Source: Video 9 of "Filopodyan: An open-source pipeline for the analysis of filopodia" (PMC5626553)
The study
The authors built software (Fiji and R) that outlines and tracks filopodia in time-lapse films and measures fluorescence at their tips and bases together with their movement. They apply it to axon growth cones of Xenopus laevis retinal ganglion cells, grown from eye explants on laminin.

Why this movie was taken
It is a cropped example from the analysis of filopodium tips. The neuron expresses mNeonGreen-ENA (a tagged actin regulator) and GAP-RFP (a membrane marker used for outlining). HILO illumination, 100× objective, single plane, about 2 s per frame; printed clock 00:00 to 03:22 (min:s). Software overlay: magenta, growth cone body; cyan, protrusion; orange/yellow, base; green, tip. The numbers appear to be track labels. Red is probably GAP-RFP; the display colour of ENA is not stated for this movie. The scale bar is probably 1 µm (from the matching figure).

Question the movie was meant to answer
How does the ENA signal at the tip of this filopodium relate to the movement of the tip over time?

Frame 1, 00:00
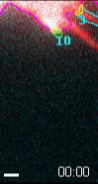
The growth cone of this retinal ganglion cell axon explores laminin with filopodia, thin fingers of membrane pushed out by bundles of parallel actin filaments. A filopodium lengthens when actin assembly at its tip outpaces the retrograde flow that draws the bundle back toward the growth cone, and it shortens when that balance reverses. Ena/VASP proteins are known from other work to gather at filament barbed ends, deliver profilin-actin and protect the ends from capping, so more ENA at the tip might be expected to speed extension. The experiment tests this in one filopodium by following tagged ENA and tip position together; it can show correlation, but not that ENA drives the movement.

At the start, filopodium 10 is barely a nub: its marked tip and base nearly touch at a pointed corner of the growth cone edge, and the substrate ahead is empty. Both fluorescent signals appear strong just behind this corner, so ENA is probably abundant there, though thicker cytoplasm would also brighten both and a separate tip cluster cannot be resolved. A neighbouring process, already long and rich in membrane marker, shows that the growth cone is actively protruding. One frame cannot tell whether filopodium 10 is emerging or is the remnant of a retraction.

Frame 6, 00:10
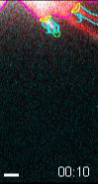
Filopodium 10 becomes a distinct finger about 1 µm long, but mostly because the growth cone edge withdraws around it. Its tip hardly moves over these 10 seconds, while its base retreats by nearly 1 µm, mostly after the first four seconds. So the early nub was neither a clear tip-driven outgrowth nor the end of a retraction: the retreating veil exposes a shaft whose tip holds its place. Probably a stiff actin bundle resists the collapse, with tip assembly roughly balancing retrograde flow or the tip anchored to laminin; actin is not labelled, so these cannot be separated. The neighbouring process also shifts in the direction of the retreat, so if the whole field drifted, the tip would really have advanced.

The strong mixed signal continues from the base into the new shaft, so ENA may have stayed with the bundle, but enrichment at the tip itself cannot be read beneath the overlay. Length and tip movement must therefore be kept separate when compared with ENA.

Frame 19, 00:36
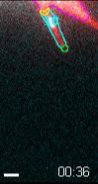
Filopodium 10 now extends by its own tip, unlike the earlier veil-driven exposure. The tip holds until about 00:14, shifts sideways by 00:18, then advances roughly 1 µm by 00:32, about 0.08 µm/s, before stalling with a hint of recoil at 00:36. The neighbouring process shifts much less during this run, so field drift cannot explain it. Tip actin assembly was therefore probably outrunning retrograde flow, then fell back to balance; slower flow could do the same. The base retreats, returns partway and retreats again, adding to the final length of nearly 3 µm, while the shaft swings to a steeper angle.

The bright mixed patch, probably rich in ENA, stays almost fixed in the proximal shaft as the tip pulls away, leaving a distal shaft dominated by membrane marker. No ENA cluster is evident at the advancing tip, so this run does not obviously need strong tip enrichment, though a faint pool could escape detection, and the track label partly covers the patch.

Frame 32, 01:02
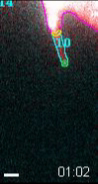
Filopodium 10 keeps extending while the growth cone advances along its shaft, so it shortens from nearly 3 to about 1.7 µm by 00:54 even though its tip never retreats. Much of the base's roughly 0.8 µm jump at 00:40–00:44 probably reflects reclassification of the swollen, bright proximal shaft as growth cone body. The patch noted earlier may therefore have been advancing cytoplasm rather than ENA held on the bundle. Filling of the corner with both signals fits veil or cytoplasm moving up the bundle.

The tip slows to about 0.02 µm/s at 00:40–00:48, then speeds up to about 0.06 µm/s at 00:54–01:02. Over the last four seconds the base barely moves, so this growth is tip-driven. A pale signal, probably ENA, appears inside the previously dark tip at 00:54 and is stronger by 00:58. Its arrival with the speed-up fits ENA promoting barbed-end elongation, but the 0.08 µm/s run without visible ENA argues against a strict requirement, and the overlay limits certainty.

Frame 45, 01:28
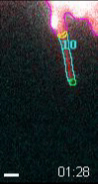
Filopodium 10 lengthens from about 2 to 3.2 µm, mainly because its tip advances about 1.4 µm in bursts. The tip moves at roughly 0.1 µm/s until 01:06, slows, and nearly stalls at 01:10-01:14 with a slight recoil and a sideways shift, when the retreating base supplies most of the added length. It surges again at about 0.09 µm/s until 01:20, then slows. Over the last four seconds tip and base shift together without lengthening, so that movement may reflect the whole growth cone or field shifting. Probably barbed-end assembly at the tip intermittently outpaces retrograde flow, although pulses in flow would look the same.

The pale tip signal, probably ENA, comes and goes: it is clear at 01:02-01:04, fades by 01:10, returns at 01:12 while the tip is still stalled, and stays through the surge until 01:22 before alternating between dark and pale. The second appearance, about 10 s long, starts before the surge, which fits ENA arriving ahead of extension, as reported for a subset of these filopodia in other work (PMC11006392). One such case could be chance. Extension continues through a shaft dominated by membrane marker.

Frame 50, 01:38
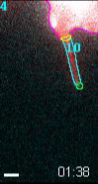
Filopodium 10 stops growing appreciably while the growth cone pushes forward beside it. Its length stays near 3.2 µm, dipping slightly at 01:30 before recovering, and the tip's roughly 0.5 µm displacement is more sideways than outward as the shaft tilts. Part of this is the base moving in the same direction, so tip assembly is probably close to balance with retrograde flow.

The growth cone fills the notch beside the base: its edge advances about 0.7 µm, leaving only a narrow cleft at 01:34 that closes by 01:36. A veil is probably spreading between actin bundles through branched actin assembly and pulling or bending the shaft sideways. However, a thin veil thickening past the outlining threshold would look similar, and would make the closure seem abrupt.

ENA shows no sustained accumulation at the tip; a paler tip at 01:30 is within flicker and falls during the slight shortening, so it does not strengthen the link to fast extension.

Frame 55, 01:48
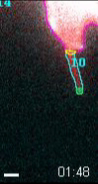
The growth cone advances along filopodium 10 and absorbs its proximal shaft, shortening it from about 3.3 to 2.6 µm although the tip does not retract. The base moves forward about 1 µm, with its largest jump at 01:42-01:44, while the tip gains only about 0.3 µm. Assembly at the tip therefore probably only slightly exceeds retrograde flow, and the shortening says little about tip activity.

The advance is local: a lobe grows beside the base while the edge next to it withdraws by about 0.5 µm. A bright mixed signal appears beside the base at 01:42, follows the lobe's advancing margin at 01:44, then narrows to its forward corner by 01:48. This fits ENA riding a protruding veil, perhaps concentrating at a new focus, but a membrane fold or thicker cytoplasm would also brighten both markers.

The tip is mostly dark, then looks filled at 01:48; one frame with an enlarged tip marker cannot establish ENA recruitment.

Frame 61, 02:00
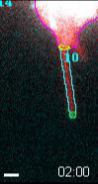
Filopodium 10 enters its fastest extension so far, growing from about 2.6 to 4.5 µm. Its tip advances roughly 1.6 µm, averaging 0.14 µm/s, while base retreat adds only about 0.3 µm. A bright streak inside the growth cone barely moves, so drift cannot explain this. The tip runs at about 0.16 µm/s until 01:52, slows to under half that until 01:56, then surges again. Barbed-end assembly probably outruns retrograde flow in both surges.

The pale tip signal, probably ENA, persists at 01:50 with a small bright centre, so the filling at 01:48 may have been real recruitment at the start of this run. But the tip is dark by 01:52, pale during the slow phase at 01:54, and mostly dark as the second surge begins. Brief recruitment could start a run, but speed does not follow ENA frame by frame.

The lobe beside the base narrows and its bright corner fades, leaving a dim membrane-rich wisp ahead: a new thin protrusion or membrane left behind by withdrawal.

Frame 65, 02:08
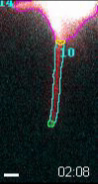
Filopodium 10 swings like a lever about its base while still growing, reaching about 5.5 µm. Its tip gains only about 0.6 µm outward, roughly half the previous rate, so assembly probably still beats retrograde flow; base withdrawal, mostly at 02:04-02:06, supplies much of the rest. The tip sweeps about 1.4 µm sideways, mostly after 02:04. Sideways travel must therefore be kept out of any comparison of ENA with extension.

The growth cone probably drives the swing by remodelling around the bundle's root. The lobe on the side the shaft leaves pulls back, and its wisp fades, favouring withdrawing membrane over a new protrusion. On the other side the growth cone sends a membrane-rich finger toward process 14, led until 02:06 by a compact pale focus that fits ENA at a protruding tip; bright mixed signal extends to the base of filopodium 10. Weak tip adhesion or free bending could also allow the sweep.

At the tip of filopodium 10 a pale signal, probably ENA, peaks at 02:02, just before a slightly faster outward step, drops out at 02:04 and is partly back by 02:06-02:08, so it cannot be tied to that step.

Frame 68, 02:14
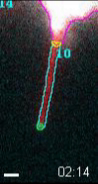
Filopodium 10 nearly stops growing but keeps swinging about its base, while the growth cone draws in around its root. It stays about 5.5-5.7 µm long: the tip advances roughly 0.2 µm by 02:10, then makes no clear outward progress, so assembly has probably fallen back to near balance with retrograde flow. Most of its 0.7 µm sideways travel comes at 02:12-02:14, when the base barely shifts. The shaft stays fairly straight, as expected of a stiff bundle pivoting at its root, whether turned from inside or swinging freely.

The growth cone edge withdraws on both sides, leaving the base on a narrow neck with dim haze beside it, probably thinning veil. The finger toward process 14 noted earlier is gone by 02:12.

A pale signal, probably ENA, fills the tip from 02:10 through 02:14, as it did for longer at 01:12-01:22. This time it coincides with stalled extension, so if real, ENA presence alone does not set speed.

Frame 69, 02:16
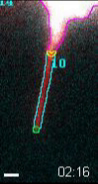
Filopodium 10 resumes slow tip-driven extension even though its measured length falls from about 5.6 to 5.2 µm. Its tip gains roughly 0.2 µm outward without matching forward movement of the nearby growth cone edge, so tip assembly probably again slightly exceeds retrograde flow, although a step this small needs later frames to confirm it.

The shortening comes from the base, which moves about 0.7 µm up the shaft. The bright mixed signal extends only part of that way, leaving a tapered, dimmer neck. Some cytoplasm has therefore probably entered the proximal bundle, while the rest of the jump may be thicker shaft being reclassified as growth cone. Haze beside the root fades, consistent with veil withdrawing or folding into the neck.

The pivoting pauses: base and tip both shift sideways by about 0.2 µm at nearly the same angle, perhaps partly through small drift.

The pale tip signal, probably ENA, weakens as the tip advances, so again it does not track speed, though the tip marker also shrinks.

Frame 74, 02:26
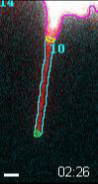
Filopodium 10 grows to about 6.5 µm, its longest so far, mostly because the growth cone withdraws from its root. The tip advances about 0.4 µm by 02:20 (roughly 0.1 µm/s), supporting the tip-driven extension suspected at 02:16. It then stalls, perhaps with a slight recoil, as assembly probably falls back to balance with retrograde flow. The base supplies the rest, retreating nearly 1 µm overall, mostly after 02:22. The bright, tapered neck shortens with it and the adjoining edge withdraws less, so cytoplasm or veil is probably draining from the proximal bundle; the neck thinning below the outlining threshold could exaggerate the jump. The tip does not follow this retreat, so the shaft is exposed rather than pulled in. The swing has essentially stopped.

The pale tip signal, probably ENA, is weak during the advance and fills the tip from about 02:22 as growth stalls. This repeats the pattern of 02:10-02:14, further weakening any simple link between ENA and speed, although marker overlap remains possible.

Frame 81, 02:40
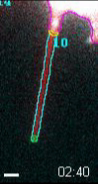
Filopodium 10 reaches about 7.2 µm through two separate steps. First, the growth cone thins around its root: the base retreats roughly 0.5 µm, mostly from 02:28 to 02:32, while the tip makes almost no net advance. Then the base nearly stops and the tip gains about 0.2 µm from 02:34 to 02:40, roughly 0.03 µm/s. Slow barbed-end assembly has probably edged ahead of retrograde flow again. The shaft tilts slightly as its root shifts away from the thinning side and its tip moves the opposite way.

Both growth cone edges withdraw beside the root, leaving a narrow bright neck, as if veil is being lost around a persistent bundle. Farther along the margin, a lobe pushes forward after 02:32, so protrusion and withdrawal are locally controlled. Pale signal at its leading corner is probably ENA, although thick cytoplasm would also look bright.

At the filopodium tip the pale signal, probably ENA, stays strong through 02:36, its longest run so far, while the tip hardly advances, then weakens at 02:38-02:40 as slow growth continues. ENA can therefore probably sit at a nearly stalled tip, where capping, monomer supply or faster retrograde flow could be limiting instead.

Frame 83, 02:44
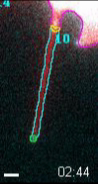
Filopodium 10 stalls at its tip while the growth cone continues to drain from its root. The tip makes no outward progress, so the slow advance seen before 02:40 has ended and assembly is probably back near balance with retrograde flow. The roughly 0.3 µm gain, to about 7.5 µm, comes from the retreating base. The neck behind it loses its bright mixed signal and becomes dominated by membrane marker, as expected if cytoplasm, with any ENA it carries, is withdrawing around a persistent bundle.

The neighbouring lobe instead spreads about 0.9 µm toward the shaft. Its new margin is dimmer and richer in membrane marker than the body behind, which fits a thin veil, probably built by branched actin. The pale signal noted earlier travels with its leading corner in every frame. That favours ENA at a protruding edge over static thick cytoplasm, though a membrane fold remains possible.

At the filopodium tip, pale signal changes only within flicker, so it adds nothing about ENA and extension.

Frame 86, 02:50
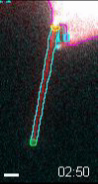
The growth cone's neighbouring lobe sweeps sideways by roughly 0.8 µm and nearly closes the notch beside filopodium 10. Its forward margin barely advances, so this is directed spreading, probably by branched actin, toward the shaft. Mixed signal refills the narrow neck and by 02:50 merges with the lobe, reversing the draining seen before.

The pale focus, probably ENA, is partly hidden at 02:46, then reappears ahead of the lobe and reaches the shaft's side, about 1.2 µm from its start. A thin membrane-rich strip trails behind it. Such a compact, travelling focus strengthens the case for ENA at a protruding edge, perhaps the tip of a small sideways filopodium.

Filopodium 10 lengthens to about 7.8 µm. Its tip advances about 0.25 µm, mostly from 02:46 to 02:48, so assembly has probably edged ahead of retrograde flow again. The base moves forward about 0.2 µm and returns, so nearly all the net growth is tip-driven. No change in pale tip signal stands out from flicker.

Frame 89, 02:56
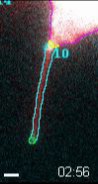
The growth cone's lobe fuses with the root of filopodium 10, closing the notch and enclosing its proximal shaft. The base jumps about 1.2 µm outward by 02:52, shortening the filopodium from about 7.8 to 6.5 µm. The outline first encloses a dim gap, which fills with mixed signal by 02:54, so the veil, probably built by branched actin, bridges to the shaft before filling in behind. Its other flank withdraws by about 0.4 µm, again suggesting sideways redistribution rather than general advance.

The pale focus, probably ENA, is hidden by the base marker at 02:52, then appears at the shaft's far side at 02:54 and broadens by 02:56. Its course is continuous with the earlier sideways travel, so it probably crossed the root as the tip of a small filopodium, though it may have joined the bundle or be a separate focus.

The tip of filopodium 10 stops advancing and draws back slowly in every step, about 0.2 µm in all (0.03 µm/s), so retrograde flow probably slightly outpaces assembly. Most shortening is therefore absorption, with only a small part from tip retraction. Pale signal at the tip shows no change beyond flicker.

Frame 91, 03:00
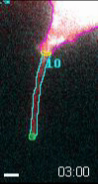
Filopodium 10 retracts faster at its tip while the growth cone keeps absorbing its root, so length falls from about 6.5 to 5.6 µm. The tip draws back roughly 0.13 µm in each 2 s step, about 0.07 µm/s, twice the rate of the slow recoil before 02:56. Retrograde flow is therefore probably outpacing tip assembly by more. The second step is partly matched by retreat of the lobe margin, so drift or whole-growth-cone movement may contribute.

Most of the shortening is again absorption: by 02:58 the base moves about 0.6 µm outward and 0.4 µm sideways, then almost stops. The shaft bends as its root shifts, but too slightly to explain the tip's retreat.

A bright streak, probably ENA-rich, now lies inside the lobe margin beside the shaft, while the neck is richer in membrane marker. Folded or thicker veil could look similar. The pale signal in the filopodium tip, probably ENA, keeps the same level as before, so the retraction occurs without any visible loss of it.

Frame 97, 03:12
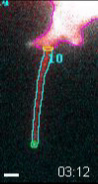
Filopodium 10 recovers from its pullback and extends again, so the retraction was only a short excursion. Its tip holds until 03:06, advances about 0.5 µm by 03:10 (roughly 0.13 µm/s), then nearly stops. The neighbouring lobe does not move outward with it, so tip assembly has probably outrun retrograde flow again. The base retreats about 0.3 µm overall, mostly at 03:12, helping length reach roughly 6.5 µm. The shaft bows by about 0.3 µm at 03:02-03:08, while its root sits off to one side, and partly straightens as the root swings back, so the bundle bends elastically rather than only pivoting.

At the root, the growth cone sends a small point sideways, away from the lobe. A pale focus, richer in ENA than the membrane-rich stub behind it, repeatedly leads that stub, fitting ENA at the tip of a small filopodium; it lies on the side to which the focus noted before 02:56 had moved and may be the same one. On the opposite flank, the bright streak moves about 1.2 µm away from the shaft into the lobe's sharpening corner, and the notch reopens as veil withdraws between them.

The filopodium tip is strongly filled at 03:06, just before the surge, dimmer while it runs, and bright again at 03:12 as it ends. This could be ENA arriving ahead of extension, but the swings are no larger than earlier ones.

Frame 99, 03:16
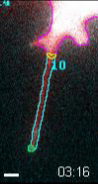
Filopodium 10 extends again at its tip while its root reshapes into a narrow neck. The tip gains roughly 0.25 µm outward, about 0.07 µm/s, without matching advance of the lobe's forward margin, so assembly has probably edged ahead of retrograde flow. Measured length still slips from about 6.5 to 6.3 µm because the base moves nearly 0.5 µm outward, mostly after 03:14. Mixed signal fills the new neck, suggesting cytoplasm entering the proximal bundle, though reclassification of thick shaft could contribute.

The notch deepens and widens as the lobe shifts about 0.4 µm away and veil withdraws between them. Root and tip move in opposite sideways directions while the bend straightens, as expected of a stiff, springy bundle pivoting as its root is remodelled.

On the other flank, the pale focus, probably ENA, fades and leaves a thin membrane-rich stub, so the nascent protrusion appears to be thinning or pulling back. The filopodium tip remains filled, and a faint pale patch also appears in the shaft behind it, 0.8 µm from the tip at 03:14 and 1.1 µm at 03:16. The patch stays nearly in place while the tip moves on, and membrane marker does not brighten clearly with it, so it is probably ENA held on the shaft.

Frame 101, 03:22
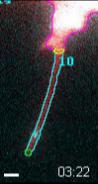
Filopodium 10 ends the movie longer, about 7.1 µm, as its tip advances and the growth cone collapses back around its root. The tip gains about 0.25 µm by 03:18 (roughly 0.13 µm/s), while the lobe withdraws slightly, so assembly probably outran retrograde flow; it then moves mainly sideways as outward growth stalls.

The lobe withdraws sharply by 03:22, removing the notch's far wall, and the opposite stub shortens. This fits veil retraction, by flow, contractility or lost adhesion. The root retreats 0.3 µm and swings 0.5 µm, yet the distal shaft does not follow. The shaft bows by about 0.3 µm to the side opposite its earlier bend, so its curvature follows the root; distal adhesion or drag probably resists the pull.

The pale patch in the shaft more than doubles in brightness and sharpens into a focus by 03:22, about 1.2 µm behind the tip, while membrane marker there hardly changes. It is therefore probably ENA concentrating on the shaft, although outline lines crowd it. It has not been carried back toward the growth cone, as retrograde flow alone would do. The tip loses its pale signal by 03:18, within the same step as the fast advance, and stays dark as it stalls. ENA may be moving from tip to shaft, or the two changes may be separate.

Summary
A filopodium's length depends on two ends: actin assembly against retrograde flow moves the tip, while veil and cytoplasm advance or withdraw around the root. At 00:00 filopodium 10 is a nub, which the withdrawing growth cone edge first exposes as a short shaft. From about 00:18 its tip extends in bursts, fastest at 01:48-02:00 (about 0.14 µm/s), separated by stalls and one pullback of almost 0.5 µm at 02:50-03:00. The shaft swings about its root at 02:00-02:14 and peaks near 7.8 µm at 02:50. The growth cone repeatedly absorbs the proximal shaft (01:38-01:48, 02:50-03:00) and drains from it (02:16-02:44, 03:16-03:22), changing length without matching tip movement. By 03:22 the tip has moved about 8 µm and the root about 1.3 µm outward, leaving 7.1 µm of shaft, so the net growth comes from the tip. Assembly and flow themselves are inferred, since actin is unlabelled.

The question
Partly. The tip's movement is clear, and its ENA signal is weak and flickering. The tip is mostly dark until 00:52, intermittently pale to 02:20, mostly filled from 02:22 to 03:16, and dark from 03:18. The signal does not vary with the size of the tip marker, so much of it is probably ENA. It appears as extension speeds up at 00:54-00:58, at 01:12 before the next surge, and at 01:48-01:50, fitting recruitment at the start of a run. Yet the tip extends while dark at 00:18-00:32, stays filled while nearly stalled at 02:10-02:14 and 02:22-02:36, and retracts at 02:50-03:00 without losing it. Average outward speed is about 0.04 µm/s in both pale and dark frames, and no lead or lag of up to 16 s stands out from chance. In other work, Ena arrival precedes protrusion in only a subset of such filopodia (PMC11006392); here no clear link is visible. Overlay and display limit this reading, so raw tip intensities are needed, and one filopodium cannot show causation.

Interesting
First, a compact focus, probably ENA, leads the neighbouring lobe, reaches the shaft by 02:50 just before the lobe engulfs the root, and appears on the far side by 02:54. A similar focus caps a membrane-rich stub there until 03:14, and another leads the finger near process 14 at 02:00-02:06. ENA probably marks small sideways filopodia, one of which may cross the root and guide veil spreading. Confidence is moderate to high for ENA at these tips, lower for a single focus throughout. Imaging ENA without overlay alongside an actin probe, then relocating or depleting ENA, would test it.

Second, the shaft stays nearly straight while swinging at 02:00-02:14, but bows by about 0.3 µm to one side at 03:02-03:08 and to the other at 03:22, following its root. The longer shaft may be easier to bend, or its distal part may be anchored to laminin or held by drag. The bending is clear; its cause is uncertain. Imaging adhesion proteins, varying laminin density and inhibiting myosin II would help.

Third, a faint patch in the shaft behind the tip from 03:14 becomes a bright focus by 03:22 with little change in membrane marker, while the tip loses its pale signal at 03:18. ENA may leave the tip and gather on the shaft, or be recruited there separately. The focus is clear but the movie ends there, so its origin is uncertain. Longer raw recordings with kymographs and an actin label could distinguish these.

